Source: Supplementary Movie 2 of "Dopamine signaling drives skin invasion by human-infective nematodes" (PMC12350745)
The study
The authors place single infective third-stage larvae (iL3s) of the parasitic threadworm Strongyloides stercoralis, which infects people through the skin, on pieces of excised skin, film them, and test which neural signals control what they do there.

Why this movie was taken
It is part of the basic description of larval behaviour on skin, and is a second example with a different larva. One larva is on rat skin that has been plucked of fur and suspended over saline, at room temperature. The larva expresses the red fluorescent protein mScarlet-I from the Sst-act-2 promoter across its whole body, shown here in grey; a body part inside the skin looks dimmer and blurred. It is a wild-type transgenic F1 larva from a mother injected with CRISPR components. Single panel, fluorescence time-lapse through a microscope, 2 frames/s, played at 8 frames/s. The authors printed text labels for behaviours on some frames. No clock or scale bar is described; in these assays the field of view was moved by hand if a larva left it.

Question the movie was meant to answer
What does an infective larva do with its head and body on the skin surface, where, and for how long?

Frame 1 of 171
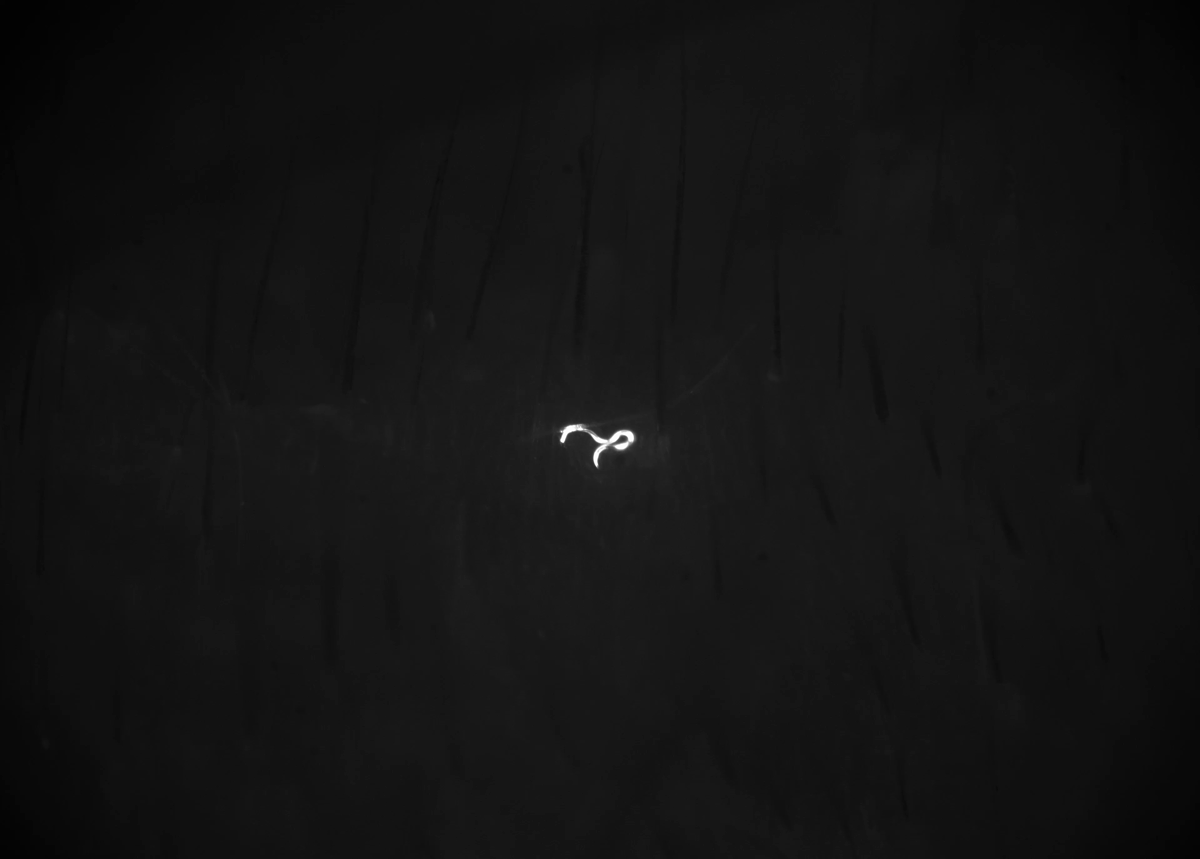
A Strongyloides stercoralis iL3 is a developmentally arrested, non-feeding larva whose task is to find a host and get through its skin. Its body-wall muscles bend it against a stiff, pressurised cuticle, driving crawling and probably also letting it press its head into the surface. In nematodes generally, head sensory neurons read chemical, thermal and mechanical cues and steer those muscles. Skin-penetrating larvae are also known to release proteases, thought to loosen the tissue. Its obstacle here is the stratum corneum of excised rat skin, broken by follicles and probably hair remnants, seen as dark streaks. Room-temperature skin without blood flow offers texture and surface chemistry but little body heat. The experiment asks how long the larva explores, where it tries to enter, and whether it succeeds.

At the start the larva is strongly bent, with one end hooked and the other looped across its own body. Act-2-driven mScarlet-I is bright and sharp along most of its length, so most of it is on the surface. A stretch between hook and loop is thinner and dimmer; it could be dipping into skin, but uneven transgene expression or a twist fits equally well. Head and tail cannot yet be told apart, and one frame cannot separate crawling from turning or probing.

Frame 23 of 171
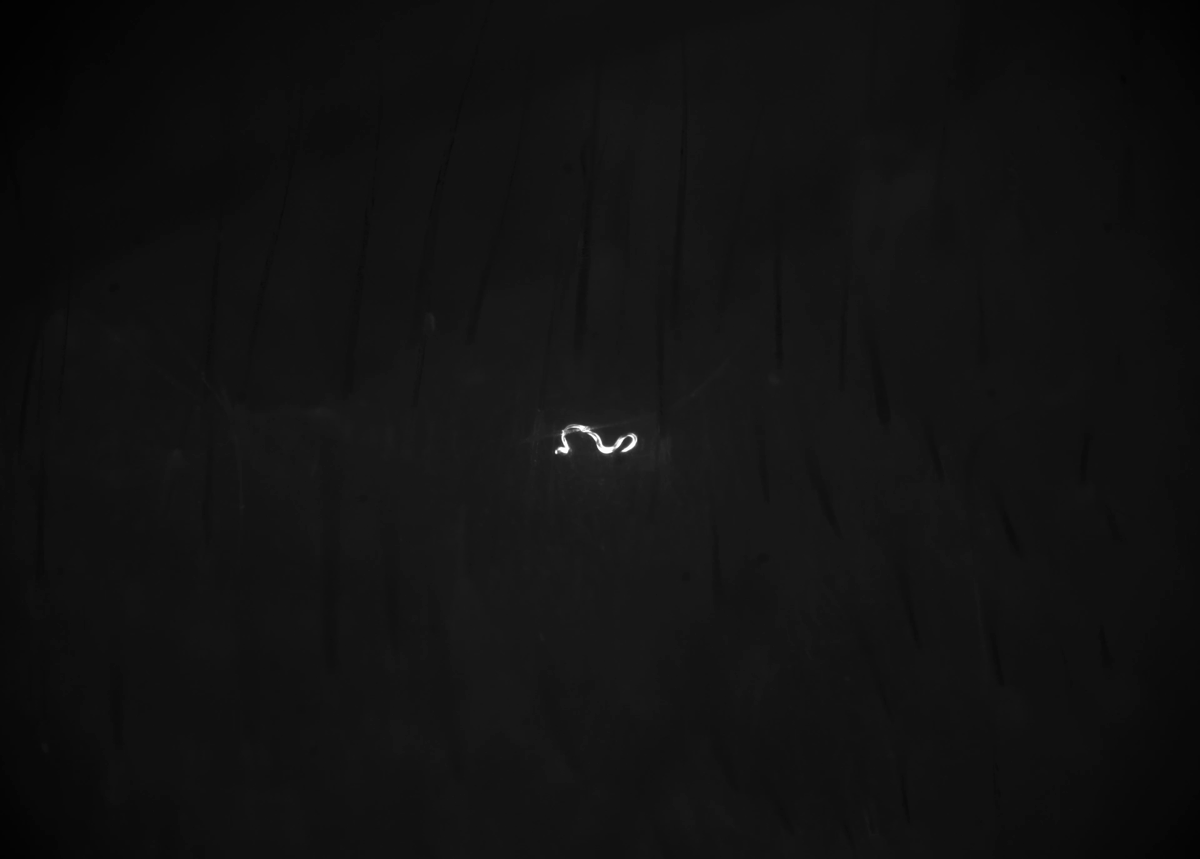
The larva stays in one spot and pushes its head against the skin for about 7 s, then slides forward. The authors' "Push" label sits by the hooked end, which is therefore probably the head. While it holds there, the arch behind the head keeps nearly the same pose, as expected if muscle contraction is bracing the bends against the skin rather than driving crawling. Midway through, from about 4 to 6 s, the head eases back by about a twentieth of a body length while the opposite end slides outward and its loop opens. The head then extends again, so the push looks like pressing, easing off and pressing once more rather than one steady thrust.

Late in the push, the opposite end is drawn back into the loop, and the hook lengthens and turns outward at its tip. Because the arch and loop stay roughly in place while the body slips through them, the larva probably follows its own track, with bends passing tailward as it advances. That supports the head assignment.

The head end stays bright and sharp, so this push shows no clear entry. Mechanical resistance or missing cues could have ended it, but the frames cannot say which. The middle stretch is now brighter, though focus has also sharpened; this weakens the earlier idea that it dipped into skin.

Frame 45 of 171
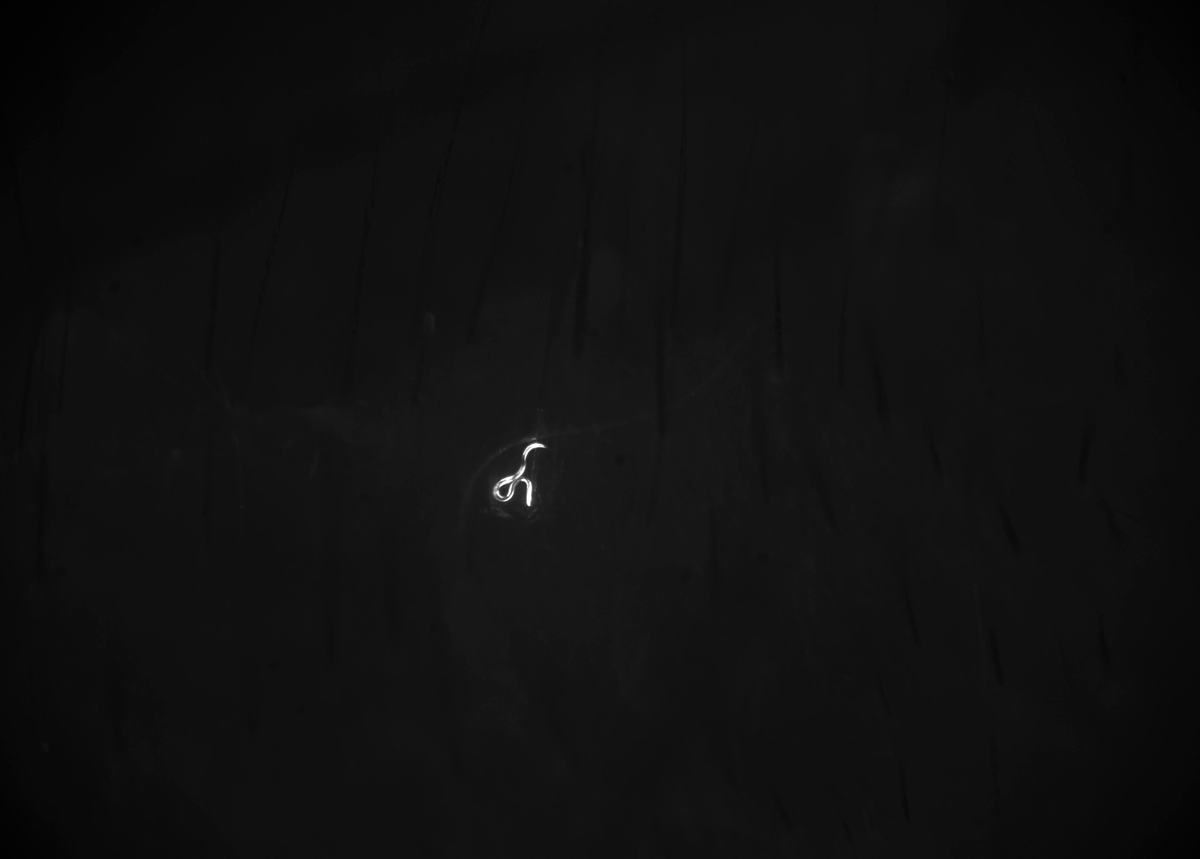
The larva tests the skin once more and then crawls off, steering into a tight turn. For the first 3 s the leading end stretches out, draws back and bends from side to side while the rear stays partly looped, as if sampling before committing. About 2 s in, with the head tip hooked about a sixth of a body length from the first push, the authors label a second push. It lasts only one recorded image, about half a second, so this contact is far briefer than the first. The head then swings to the other side, the body opens into regular waves and the formerly hooked end leads, which strengthens the head assignment. By the end the tail lies about where the head was some 6 s earlier, so the larva covers roughly one body length in that time.

In the last 2 to 3 s the head doubles back and the front loops over or against the midbody while the rear follows. In nematodes generally, a strong bias toward dorsal or ventral muscle in the head and neck makes such turns. Here it probably redirects the search after two pushes that led to no entry, though spontaneous reorientation or a texture cue fits too.

Both ends remain sharp and bright, so there is still no sign of entry: this is surface exploration.

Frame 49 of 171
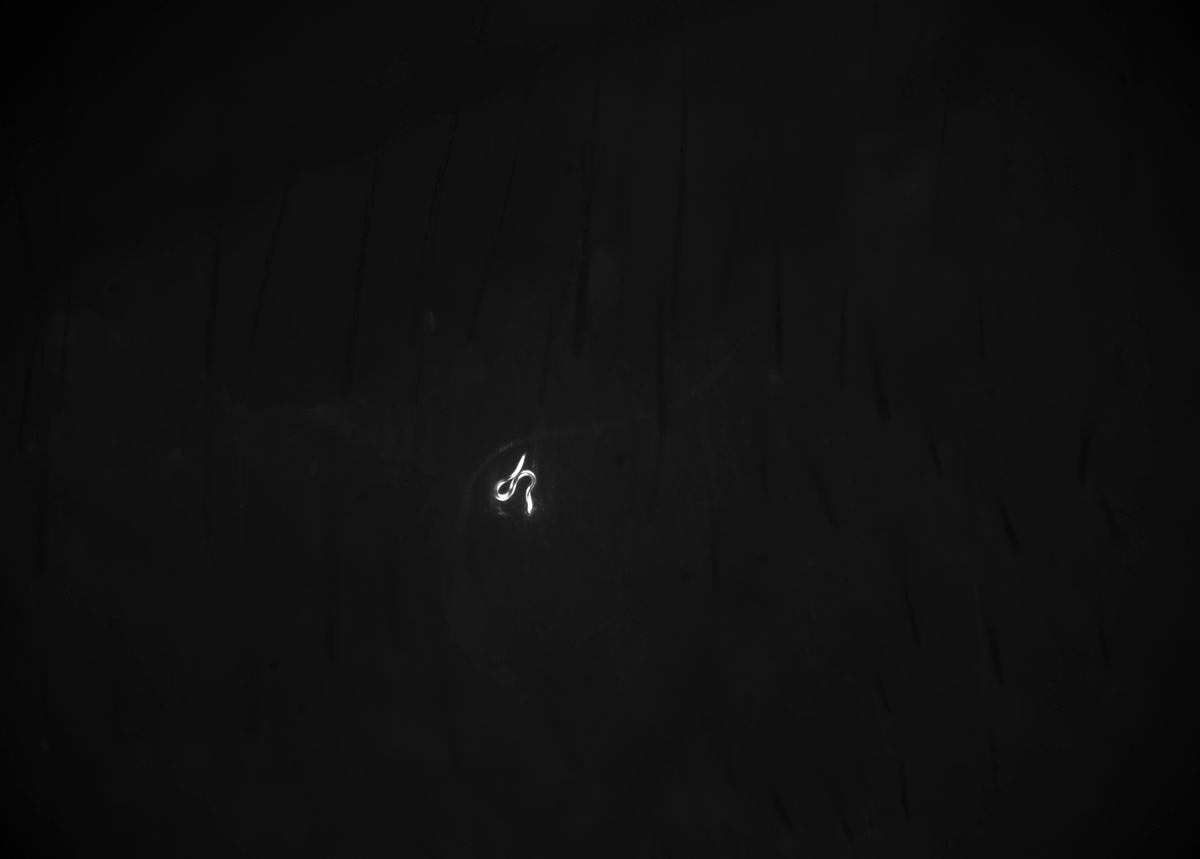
The larva carries its turn through by crawling forward over its own body. Over these 1.5 s the tail is drawn in along the path the rear body had taken, losing its hook as it straightens behind the crossing. The loop stays nearly where it was, so the body is again sliding through a bend that holds its place on the skin, as in the earlier departure.

The head gains less ground than the tail gives up. The length fed through the loop goes mostly into the arch behind the head, which rises and widens while the head tip moves only slightly farther out. The neck may simply be bending more deeply to steer, or the head may be slowed by friction or starting to press on the skin while the rear keeps driving forward. So short a movement cannot separate these. The head stays bright and sharp, so nothing shows it entering.

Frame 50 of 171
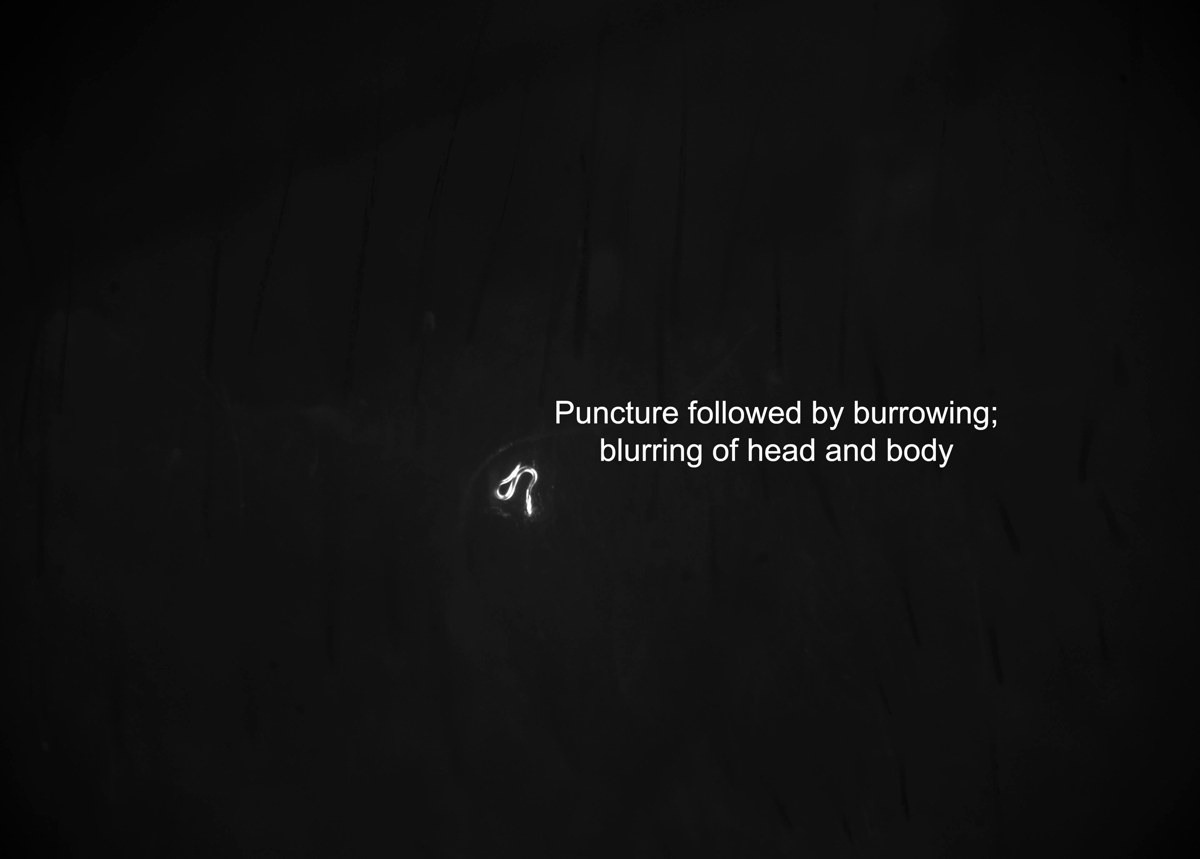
The larva is probably now driving its head into the skin. The authors place the start of "puncture followed by burrowing" here, which favours the last note's idea that the head was pressing on the skin rather than only steering. In this half second the tail is drawn farther in toward the crossing, while the head tip stays almost where it was and the arch behind it barely shifts. The rear therefore keeps feeding body forward against a nearly stationary front, as expected if the bends brace the larva while muscle force is directed at the head. Released proteases might also soften the stratum corneum, but nothing here reports them.

The front is still bright, but its smooth outline has begun to break into streaks, and flecks of light show in the skin beside the tip. That is what a tip just under or pressed hard into scattering tissue would produce, so at most the tip can have entered. Deeper burrowing should show as progressive dimming from the head backward along the body.

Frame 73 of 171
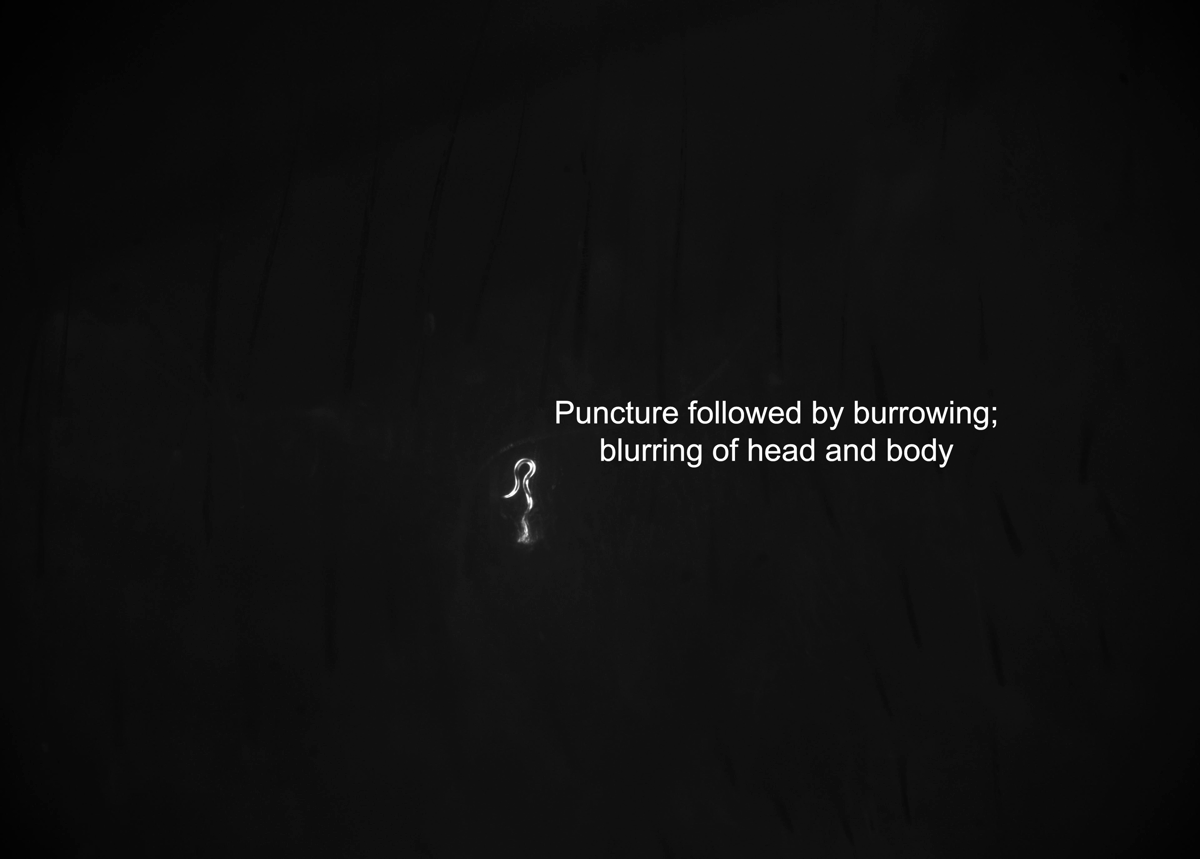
The larva appears to break through the surface and slide its front end into the outer skin. For about 3 s the head barely advances while the rear keeps feeding through its loop and light scatters from the skin around the head tip. The tail then slips free of the loop, and within about 1 s the head bends to one side and moves forward by roughly a tenth of a body length; the front edge of its glow reaches about a sixth by 2.5 s. A hold followed by a surge is what tissue that resists and then yields would produce, though the tail's release could also have freed the body to slide.

After the surge the stretch behind the head turns thin and dim, while the head region stays a compact bright patch with speckled light around it for about 4 s. Only in the last second does that patch lose its intensity and become hazy, while the arch and tail end sharp. Focus drifts briefly over the whole larva before the surge and over the rear after it, but recovers, so it does not explain the lasting change at the front. This is the head-first blurring expected of burrowing. The front is still visible, so it is probably shallow.

Over the last 3 to 4 s the head hardly gains ground, and the arch stays nearly in place, perhaps bracing the larva against renewed resistance.

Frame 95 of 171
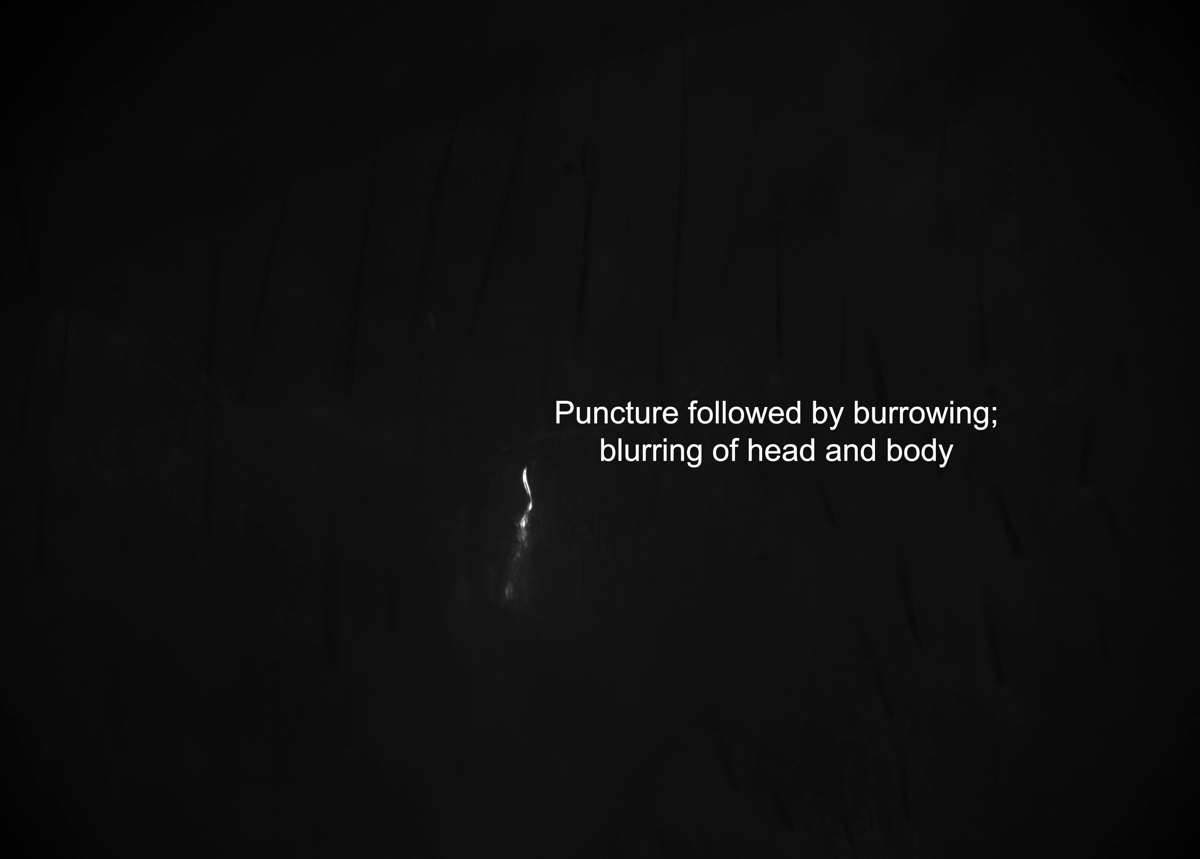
The larva is now burrowing steadily, feeding its body through what looks like a single entry point. After about 2 s of little progress, the head end of the haze advances at a fairly even pace, gaining roughly a third of a body length over these 9 s. The tail follows around the arch and straightens out of it by about 6 s. The boundary between sharp rear and hazy front stays nearly fixed on the skin while the body slides past it, as expected at an entry hole. By the end only a little over a quarter of the body length is still sharp outside it, so nearly three-quarters has probably passed in.

Advance continues after the arch is gone, so the arch cannot be the only brace; the buried part probably now pushes against the tissue around it. The hazy part runs almost straight and stays visible, suggesting a shallow, oblique tunnel, probably within the outer skin layers. It spans only a little less than the length that has entered, so strong folding or a steep dive is unlikely so far. Sliding under a loose flake of stratum corneum could look similar, and depth is not measured here.

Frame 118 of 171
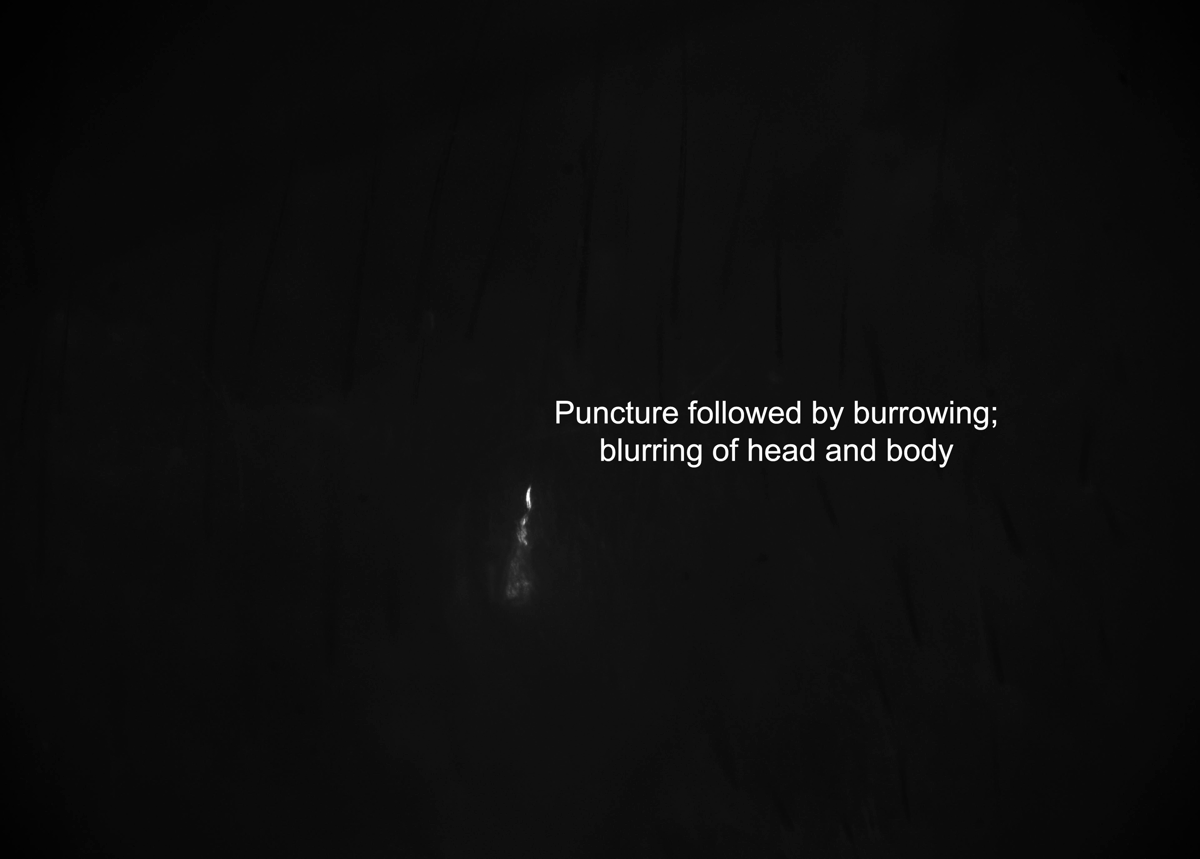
The larva keeps pulling itself into the skin for about 4.5 s, then stalls with its tail still outside. The tail is drawn toward the presumed entry hole by a little over a tenth of a body length, leaving only a short stretch, roughly an eighth of the body, bright and sharp. Over the last 4 to 5 s the tail holds its place.

The hazy front gains almost no ground along the skin while the tail advances. Instead it widens and loses its narrow outline, and the larva's visible length shortens to about 70% of its full length. The incoming body is therefore probably going deeper or folding into bends inside the tissue, where scattering blurs it. This modifies the earlier picture of a straight, shallow tunnel, and depth is still not measured.

The stall could mean that the head has met a tougher layer, or that the buried body is bending for grip before the next advance. Muscle activity inside the skin cannot be resolved here, so the larva may be working hard without moving forward. Entry is still incomplete.

